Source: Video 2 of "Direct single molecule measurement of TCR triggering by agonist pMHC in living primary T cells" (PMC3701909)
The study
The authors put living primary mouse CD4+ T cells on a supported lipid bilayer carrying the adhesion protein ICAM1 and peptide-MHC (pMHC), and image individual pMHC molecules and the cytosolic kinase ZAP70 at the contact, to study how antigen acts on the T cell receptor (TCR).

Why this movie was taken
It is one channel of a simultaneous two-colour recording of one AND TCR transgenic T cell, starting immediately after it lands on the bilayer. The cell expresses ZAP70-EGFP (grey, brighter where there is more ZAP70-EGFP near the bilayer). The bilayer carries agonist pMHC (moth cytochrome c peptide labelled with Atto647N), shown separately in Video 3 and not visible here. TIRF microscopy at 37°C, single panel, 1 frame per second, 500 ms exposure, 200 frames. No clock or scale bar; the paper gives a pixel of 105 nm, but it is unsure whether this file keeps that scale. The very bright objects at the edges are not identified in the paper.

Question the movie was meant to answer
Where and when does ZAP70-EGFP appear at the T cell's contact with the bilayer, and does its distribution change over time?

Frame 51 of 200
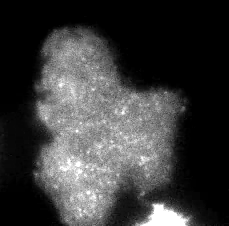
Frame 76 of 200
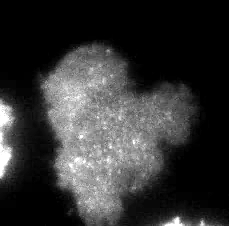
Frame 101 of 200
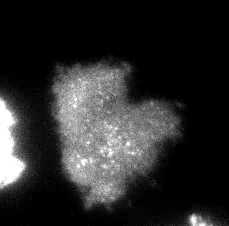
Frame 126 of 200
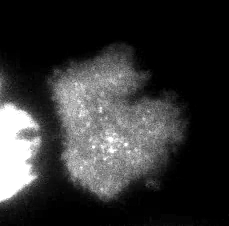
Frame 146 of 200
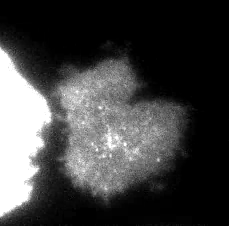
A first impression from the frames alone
One ZAP70 site outlives its visible agonist by about 100 s. In this movie one ZAP70-EGFP punctum appears at about 33-35 s and persists while creeping inward until about 150 s. According to the notes on the simultaneous pMHC recording (not shown here), one agonist spot was already there and vanished in a single step at 47 s. The punctum did not fade afterwards; it brightened slightly by 76 s. Known: ZAP70 docks on doubly phosphorylated ITAMs and exchanges with cytosol. Inference: the receptor site may keep a local kinase memory after its ligand leaves, or a triggered receptor may have seeded a cluster. The notes report quick ZAP70 loss at most other agonist sites, so this is an exception that needs explaining. Label bleaching or serial engagement by unlabelled pMHC are simpler alternatives.

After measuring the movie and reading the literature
Kinase spot outlasts its visible antigen molecule
At one of the contact sites in one T cell, a cluster of the signalling kinase ZAP70 stays for about 100 seconds after the labelled antigen there stops being visible, but the recording cannot tell whether the antigen left or its dye simply went dark.

The main test needed for any memory claim, whether the agonist really left, could not be run. A substitute, looking for a diffusing halo after disappearance, was inconclusive: 24 endings showed some excess one frame later, leaning towards unbinding, but its control at 14 starts failed and this site was too noisy. Everything below is one site in one cell.

The observation itself holds. One slow, bound agonist is tracked from frame 12 and disappears in one step between frames 46 and 47. ZAP70 on its path is at background until about frame 33, then rises and stays within about a pixel of it. After the agonist disappears ZAP70 climbs from about 65 to 92 grey levels by frames 71-80, stays at 70-79 until frame 140 while moving inward, and dims around 141-150 at the crowded centre.

The cause is not seen. The paper says unbinding and bleaching are indistinguishable. Free agonist fluorescence outside the cell falls with e-fold times mostly 55-96 s while bound spots keep brightness. If this is bleaching, it competes with the paper's 54 s unbinding time, and the legend's tau_off<<tau_bl would not hold for this movie. Clipped 8-bit data, diffusion and unstable corner fits make that an estimate. A later study of this type attributes 31% of losses to bleaching. I therefore favour invisible agonist, bleached in place or re-engaging dark, at about 55%. Against it, unbinding remains slightly likelier for any single disappearance, and a bleached molecule would last 100 s more only 16% of the time. Ligand-free persistence is possible, but ZAP70 leaves phosphorylated ITAM with a half-life near 3 s and its stay follows ligand dwell, so it would need sustained phosphorylation.

Nor is the site shown to be exceptional. Six agonist endings had readable ZAP70: two clearly persist, one is lost at once and three are ambiguous. Sixteen of 28 long ZAP70 tracks never have a sustained visible agonist. Cell-wide matching, 5 of 67, is not clearly above shifted controls, one of which also gave 5.

The authors appear to have boxed and enlarged this very site in Figure 4A: red, then both, then blue alone. Figure 4C shows another ZAP70 trace staying high after agonist loss, and supplement 2B shows the opposite order. The event is therefore in print. What remains is its time course and the warning about dye loss in this movie. Laser-power variation would decide it.

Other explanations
1. Ligand-free persistence, true unbinding with ITAMs kept phosphorylated (about 20%). For: ZAP70 grows after the visible ligand goes; halo excess at endings leans to unbinding. Against: later work gives ZAP70-ITAM half-life about 3 s on doubly phosphorylated peptide, and longer membrane stay with longer TCR-pMHC half-life, so 100 s would need continued rephosphorylation. Untested here.
2. Neighbouring or merged receptor clusters supplying the ZAP70 (about 15%). For: gradual rise to frame 75. Against: one compact track, no obvious merge before the centre.
3. Chance passage of an unrelated punctum (about 8%). For: cell-wide agonist-end to ZAP70-track matches are 5 (of 67), against 0, 0, 0, 5, 0, 2 in shifted controls, so that matching is not clearly above chance. Against: 13 consecutive frames within about 1 px, with ZAP70 rising on the agonist's own path.
4. Tracking, registration or focus artefact (about 2%): checks speak against it.
'An exception that needs explaining' is not supported: 8 of 71 ended agonist tracks were flagged, 2 of these with no readable intensity, leaving 6 with split outcomes. 16 of 28 long ZAP70 tracks had no visible agonist for 5 frames running.

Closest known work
Nearest: PMC3701909 (source, opened): plots the handover (Figure 4A inset) and persistence (Figure 4C). Left as new: only the measured time course at this site and the field-decay estimate.
PMC8892339 (opened, passages): ZAP70 half-life on doubly phosphorylated ITAM about 3 s; ZAP70 half-life in T cells depends on TCR-pMHC half-life. Differs: ZAP70 single molecules, ligand not watched leaving.
PMC9718779 (opened, passages): single pMHC:TCR events with LAT condensates whose lifetime does not correlate with binding dwell; bleaching 99 s, dwell about 45 s, 31% of losses by bleaching. Same assay type, different readout.
PMC8120804 (opened, passages): signals gone about 15 min after receptor input is cut; populations.
PMC6488292 (opened, passages): light-tuned ligand half-life; ZAP70 at clusters, not single sites.
PMC6336795 (opened, passages): ZAP70 and LAT microcluster kinetics, no ligand departure.

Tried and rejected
Halo test for unbinding versus bleaching: inconclusive, start control failed. Cell-wide matching of agonist ends to ZAP70 tracks: 5 of 67, not clearly above shifted controls. Ensemble before/after at fixed position: 12.0 to 9.3, shifted 2.6, n=72; weak because sites move. Duplicate frames, misregistration and focus loss: rejected. 'Exception' framing: dropped. Nine searches gave no other paper with ZAP70 outlasting a single visible pMHC.

